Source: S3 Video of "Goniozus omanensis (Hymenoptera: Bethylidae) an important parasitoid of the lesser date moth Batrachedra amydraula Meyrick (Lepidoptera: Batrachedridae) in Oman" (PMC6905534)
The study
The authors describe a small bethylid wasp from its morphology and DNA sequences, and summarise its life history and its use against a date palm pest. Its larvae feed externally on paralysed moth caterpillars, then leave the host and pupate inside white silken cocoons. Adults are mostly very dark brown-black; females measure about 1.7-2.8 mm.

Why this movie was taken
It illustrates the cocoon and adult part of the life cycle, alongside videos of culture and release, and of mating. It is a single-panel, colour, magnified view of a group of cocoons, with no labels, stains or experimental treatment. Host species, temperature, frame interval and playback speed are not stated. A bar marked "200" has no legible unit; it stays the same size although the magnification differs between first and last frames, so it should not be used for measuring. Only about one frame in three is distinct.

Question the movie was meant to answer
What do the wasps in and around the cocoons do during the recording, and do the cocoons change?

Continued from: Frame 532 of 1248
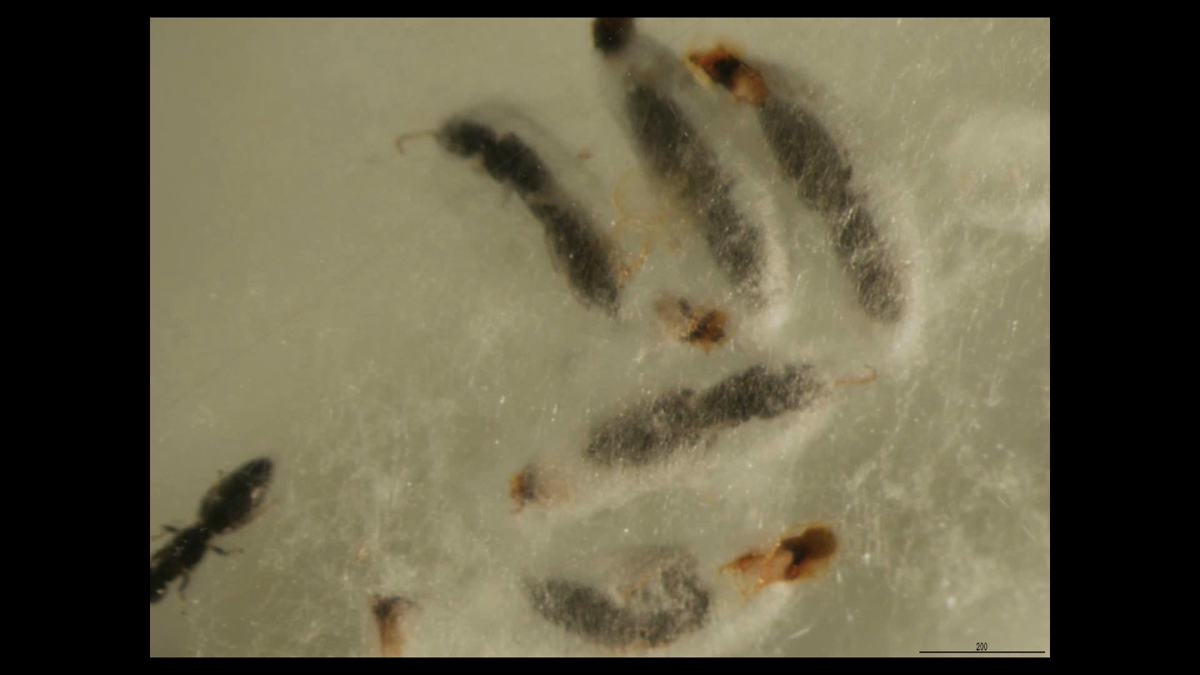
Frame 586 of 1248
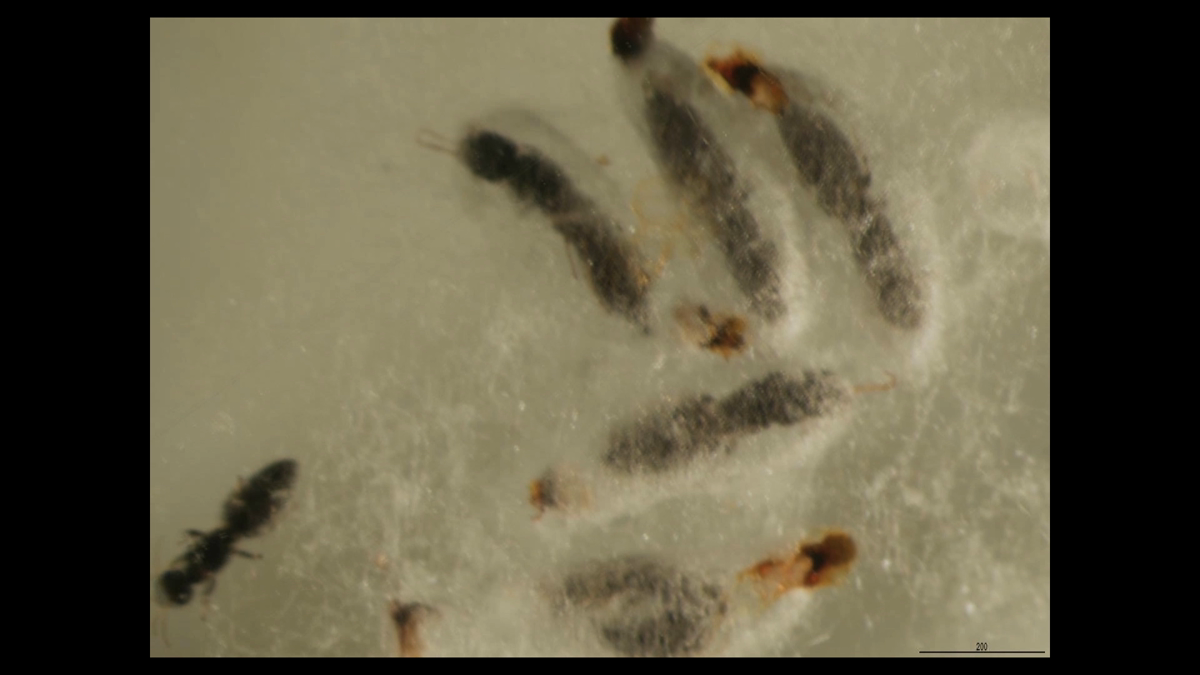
The farthest occupant is turning end for end inside its cocoon, the clearest evidence yet that it is a supple, active wasp and not a quiescent pupa. From a strong curl, its upturned end advances back over the rest of the body, closing the body into a ring by mid-interval. That upper limb then reaches the far side while the lower end draws toward the waste mass, leaving the wasp doubled on itself. Flexion at the waist probably makes this U-turn possible in so narrow a space, perhaps to bring the head to the end where a dark tip projected earlier, though which end is the head is unclear.

The wasp under the thinnest silk also rolls, in the same middle period: its head rounds, a slender leg appears beside the abdomen, and later two antennae project together. Its abdomen tip settles slightly rearward, so it is not crawling out. The hooked thread beyond the next cocoon keeps its shape, and so does the wasp beside it. No cocoon visibly opens, and the free adult holds still.

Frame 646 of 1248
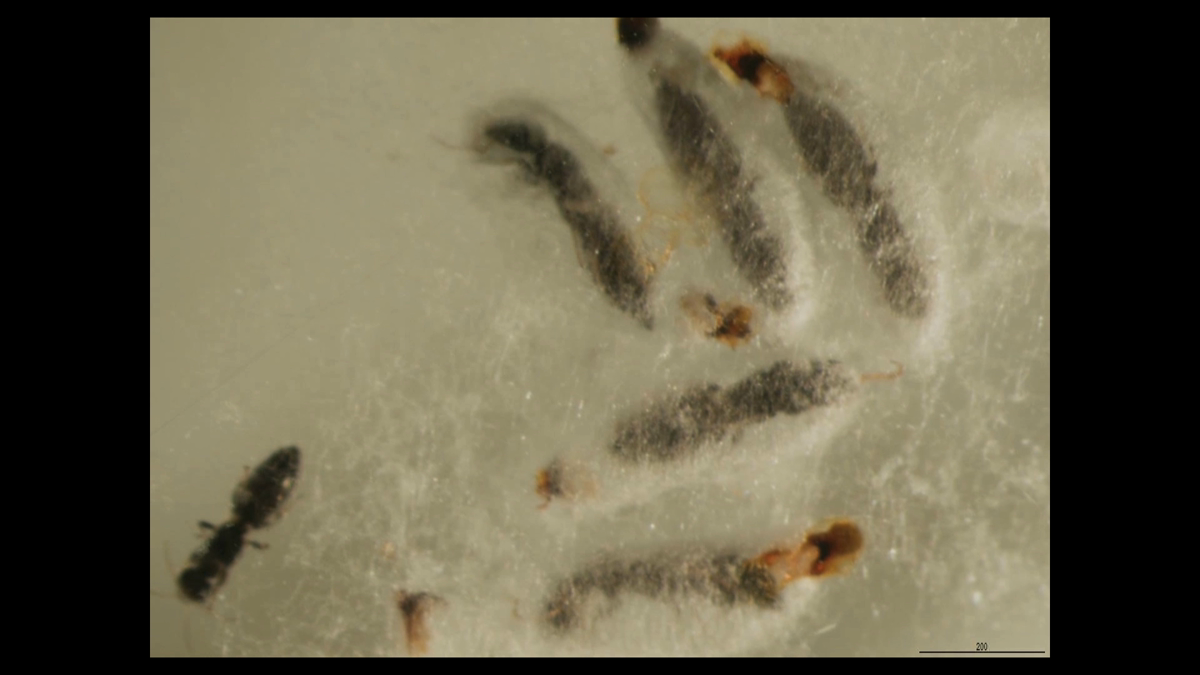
The farthest occupant completes its turn, leaving its body reversed within its cocoon. Doubled at first, it pushes its upper limb along the cocoon away from the waste while the lower limb swings round and up behind it. By mid-interval it lies nearly straight, with the trailing end against or close to the waste, and it then holds a shallow arch, its far end bent down. Uncoiling is quick and settling slow, as expected if flexing the waist past the fold is the hard part. A faint thin mark beyond the far end could be an antenna, so the head may now face away from the waste, but this is uncertain. If so, the tapered end that lay there before the turn was the abdomen.

The wasp under the thinnest silk rolls onto its side: folded limbs appear beneath its forebody, the leg beside its abdomen disappears, and its head looks flatter. It gains no ground and no opening shows. The free adult only pivots slightly. The hooked thread keeps its shape.

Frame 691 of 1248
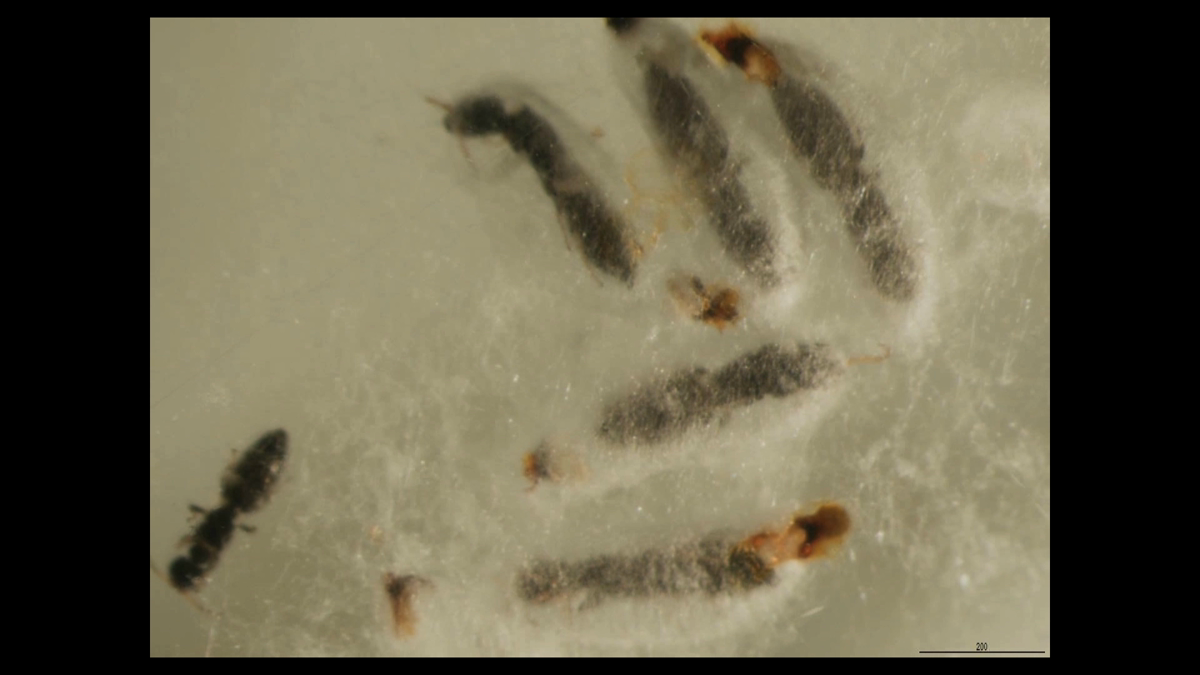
The wasp under the thinnest silk now makes a clear forward move, beyond flexing in place. Its abdomen tip draws away from the waste early in the interval; its head then pushes ahead, and two antennae spread, one forward and one downward. Allowing for reframing, the body advances by somewhat under a tenth of its length. This order suggests that it gathers its rear, braces against the cocoon and drives its forebody on. The advance mostly regains ground, however: its abdomen tip and head return to about where they lay at the start of the recording, before it had settled rearward. Its head and antennae lie at or past the faint silk margin, so it may be trying an exit, though no hole or chewing is visible.

The farthest occupant finishes settling after its turn: by mid-interval its shallow arch straightens and its bent-down end lifts into line with the cocoon. It then holds still, well placed to work at the end away from the waste if its head is there.

The hooked thread keeps its shape and the wasp beside it stays put. The free adult remains in place, without contact.

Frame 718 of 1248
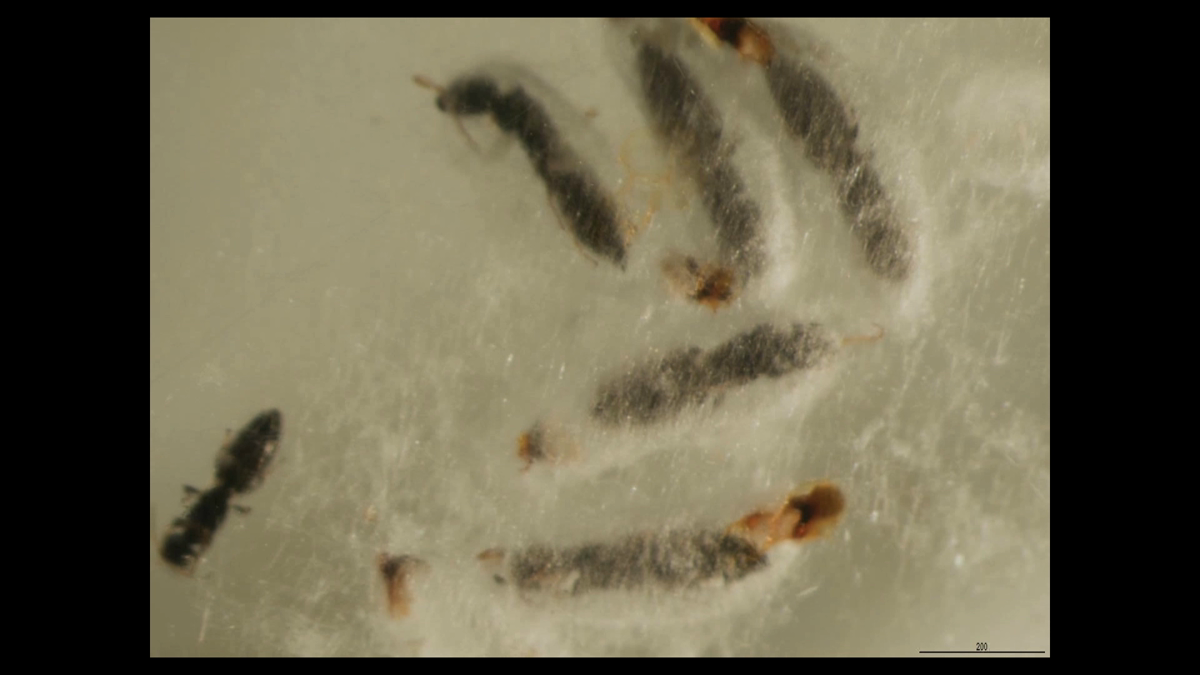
Two wasps now work at the ends of their cocoons. The one under the thinnest silk opens its mouthparts: a pair of short dark pegs, almost certainly its mandibles, part in front of the face early in the interval and close again by about frame 709. In Hymenoptera the mandibles cut the silk at emergence, so this looks like a bite or a test of the wall, although no silk is seen to tear. The wasp adds no ground; its antennae stay spread, and its abdomen and limb outline changes only briefly.

The farthest occupant is probing the cocoon end it faced after turning round, which supports the earlier guess that its head lies away from the waste. Faint marks appear just beyond its blunt end around the middle of the interval, and by the end a short pale-brown projection and a small dark point stand ahead of the body. These are probably an antenna and part of the head. They lie outside the pale rim that bounds its silk-veiled trunk and look sharper than the trunk does, so the cocoon is probably open, or nearly so, at this end. Its trunk hardly advances, so it is reaching in place.

The hooked-thread wasp, the outermost upright wasp and the free adult make no clear movement.

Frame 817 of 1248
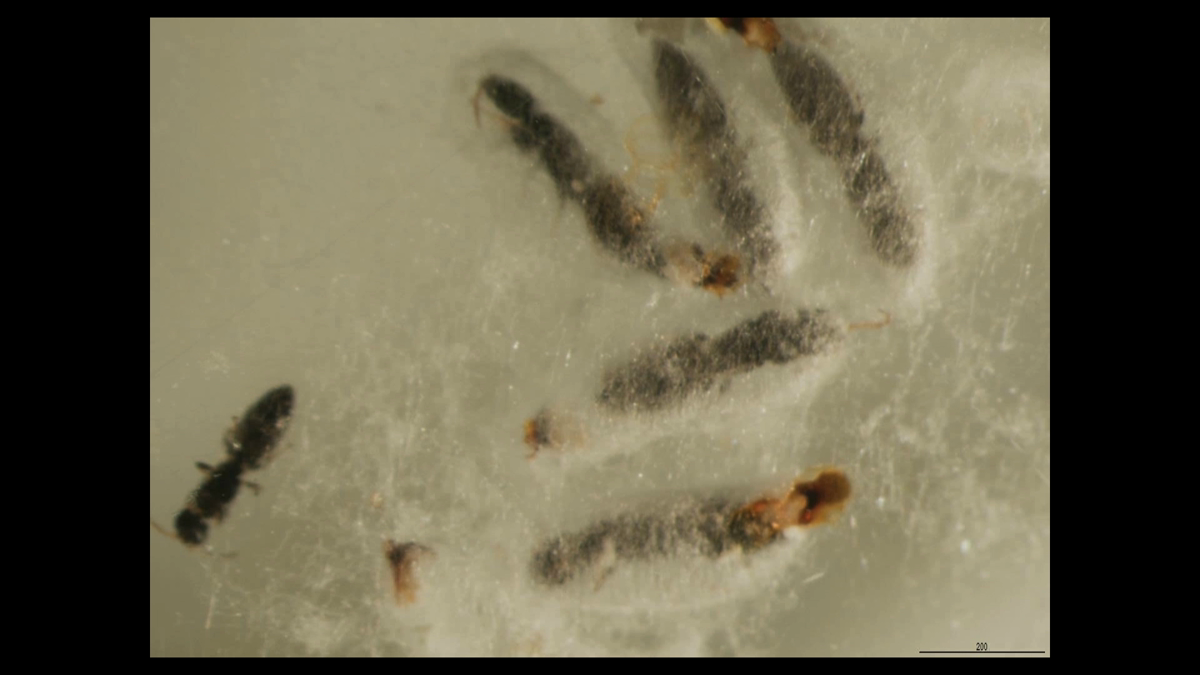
The farthest occupant puts the front of its head outside its cocoon, then withdraws. A dark bar grows just beyond the pale silk rim during the first half, with a looping antenna ahead of it and a thin one below. These parts are dark and sharp, whereas the trunk behind the rim is veiled by silk, so the head has probably passed through an opening. Near mid-interval it pulls in quickly, and the forward end bends down with a pale limb-like part beneath.

The wasp under the thinnest silk backs down its cocoon at the same moment. Its forebody straightens and the whole body slides rearward by about a seventh of its length, until the abdomen tip meets the waste; then it slows. Its head lies clearly inside the faint silk outline, antennae folded close to the face. It probably shuttles within its cocoon, bracing, testing and withdrawing. A shared disturbance could explain the matched timing, but so could coincidence.

The middle upright occupant moves the other way. Its whole body slips toward its lower end by nearly a tenth of its length, and a thin brown thread, perhaps an antenna, briefly shows beyond that end. The free adult stays nearly in place.

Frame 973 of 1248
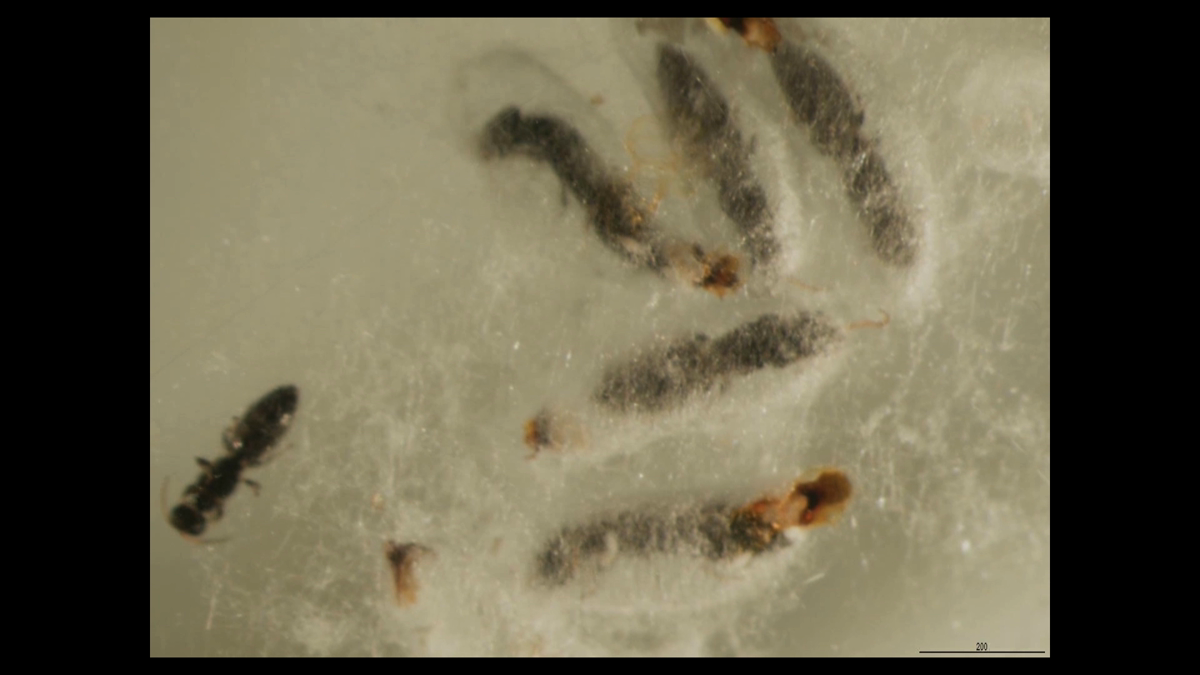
The farthest occupant puts its head out again and holds it there longest, then retreats, so it too shuttles within its cocoon. Its down-bent end straightens and pushes away from the waste by roughly a fifth of its length. Around mid-interval a dark, pronged front of the head stands beyond the pale silk rim, with both antennae bending and swinging freely in front of it. It then pulls back quickly, leaving only a faint curved antenna in front. The head therefore faces away from the waste, and the cocoon is probably open at this end, although the gap may be too small for the body.

The wasp under the thinnest silk rolls early, narrowing its head and reaching an antenna along the silk. It then arches and finally hooks its head sharply down, leaving clear space inside the faint outline, so it has room to turn but no visible exit. It withdraws while its neighbour is still reaching, which weakens the shared-disturbance idea.

A thin brown thread emerges beyond the middle upright cocoon's lower end and keeps curling, straightening and swinging, so it is almost certainly that occupant's antenna. The free adult sweeps its antennae and pivots slightly, without contact.

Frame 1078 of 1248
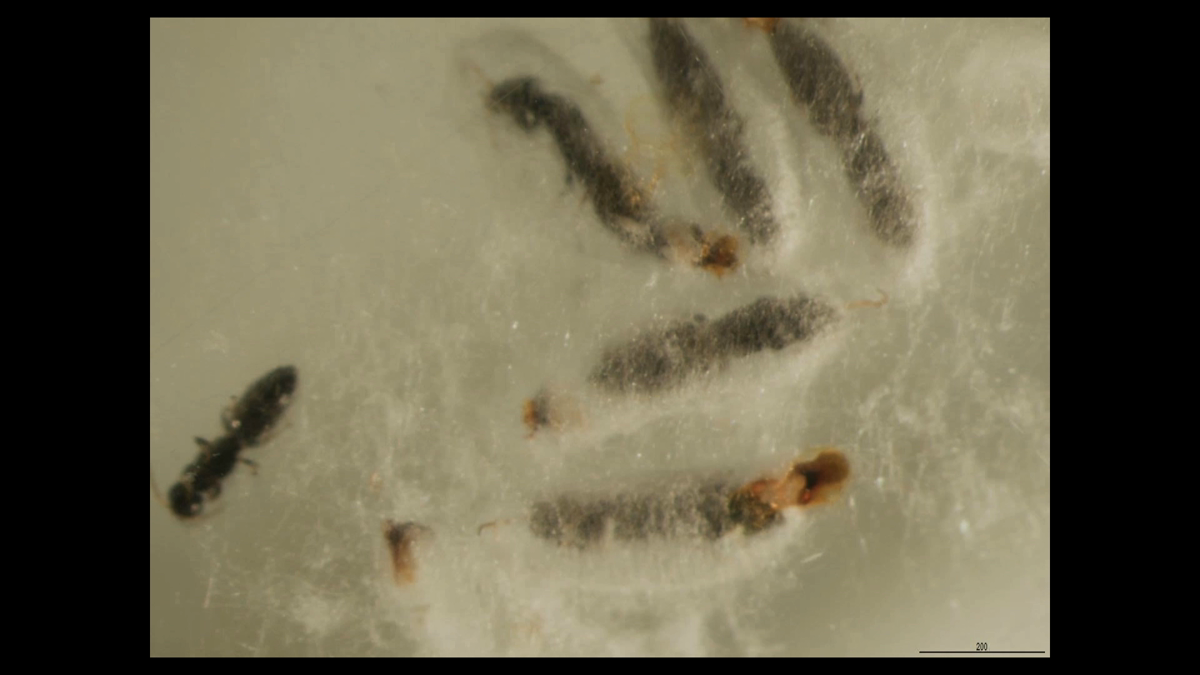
The middle upright cocoon is probably already open at its lower end, because its occupant pushes part of its head out there and takes it back. Its antenna lengthens first; then a dark piece from which the antenna springs emerges behind it, is largest near mid-interval with a second dark fragment beside it, and shrinks away until both are gone. The piece is therefore probably the front of the head. At the end the trunk also slips back up the cocoon, giving up much of its earlier advance. This wasp is a living adult testing an exit, although chewing is not visible. The hooked thread at the next cocoon resembles this antenna in form, but it never moves, so it could be the antenna of a motionless wasp or a loose fibre.

The farthest occupant straightens its bent forward end and finishes with a hooked antenna reaching well ahead of its body, outside the silk rim. The wasp under the thinnest silk lifts its hooked head early, moves its antennae and a dark limb-like part beneath it, then lowers its head again without exiting. The free adult stays put, without contact.

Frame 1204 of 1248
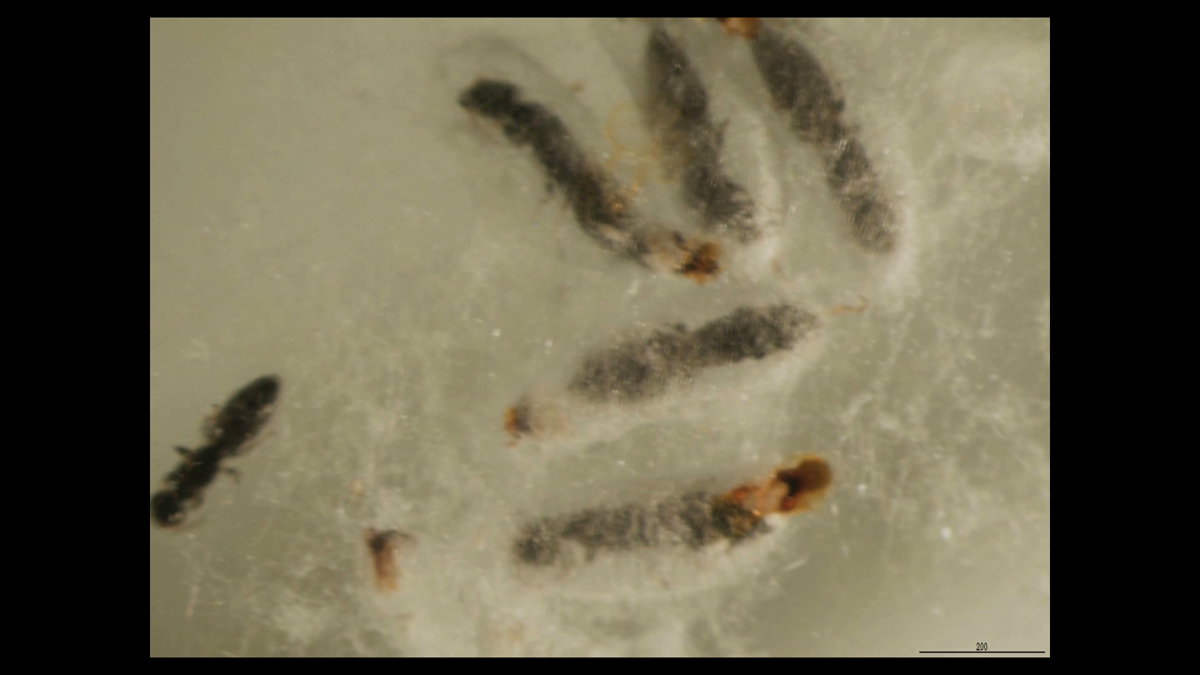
The middle upright occupant keeps working its whole body, not only its head, which strengthens the view that it is an adult preparing to leave. After its retreat, a thin brown antenna reappears beyond its cocoon's lower end early, persists through most of the interval, and shrinks to a speck by the end. Meanwhile its trunk narrows, a waist appears, limb-like points show along its side and its lower end bends, so it is probably rolling. The repeated reach fits a small existing opening, but no chewing or exit is visible.

The farthest occupant quickly withdraws the antenna it had held ahead and tucks its front end down, with a pale, curved appendage beside it. It then holds a bent-down, rounded head, perhaps working the silk or grooming. The wasp under the thinnest silk moves a limb or antenna beneath its head, then straightens forward, dips and lifts again, its rear still beside the waste. The free adult stays put.

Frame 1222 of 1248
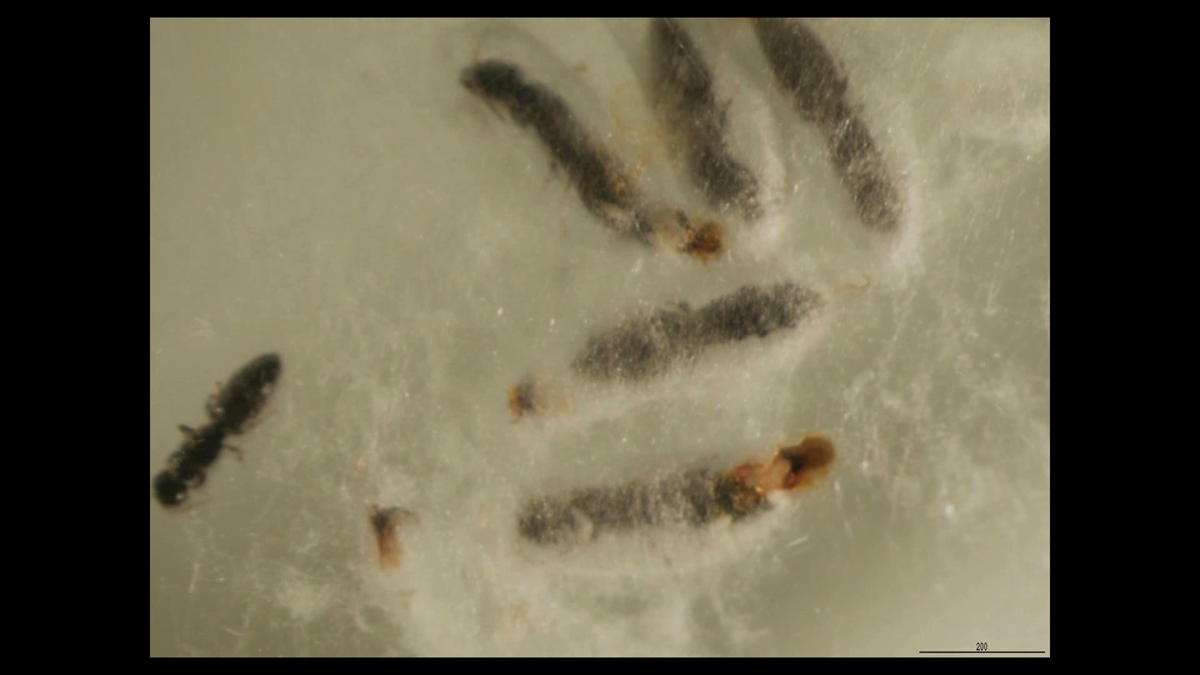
The brood stays enclosed, and this short interval brings only small adjustments by wasps still working inside their silk. The farthest occupant probably lifts its front end: the rounded, bent-down head seen before comes more into line with the trunk around mid-interval, leaving a blunter end, while the pale appendage stays below. The rear holds its place beside the waste, so this is a neck or forebody movement, perhaps a change of working angle against the silk, not an advance.

The middle upright occupant's last brown speck beyond its lower end is no longer evident, consistent with a fully withdrawn antenna, though so small a part could be lost to focus. The wasp under the thinnest silk keeps its rear at the waste and lifts its head slightly; by the end one antenna rises along the inside of the silk while a thin appendage hangs below, so it is feeling the cocoon wall.

The large shared shift is reframing. The free adult holds its stance, its limbs clearer through sharper focus, and no new opening, exit or contact is visible.

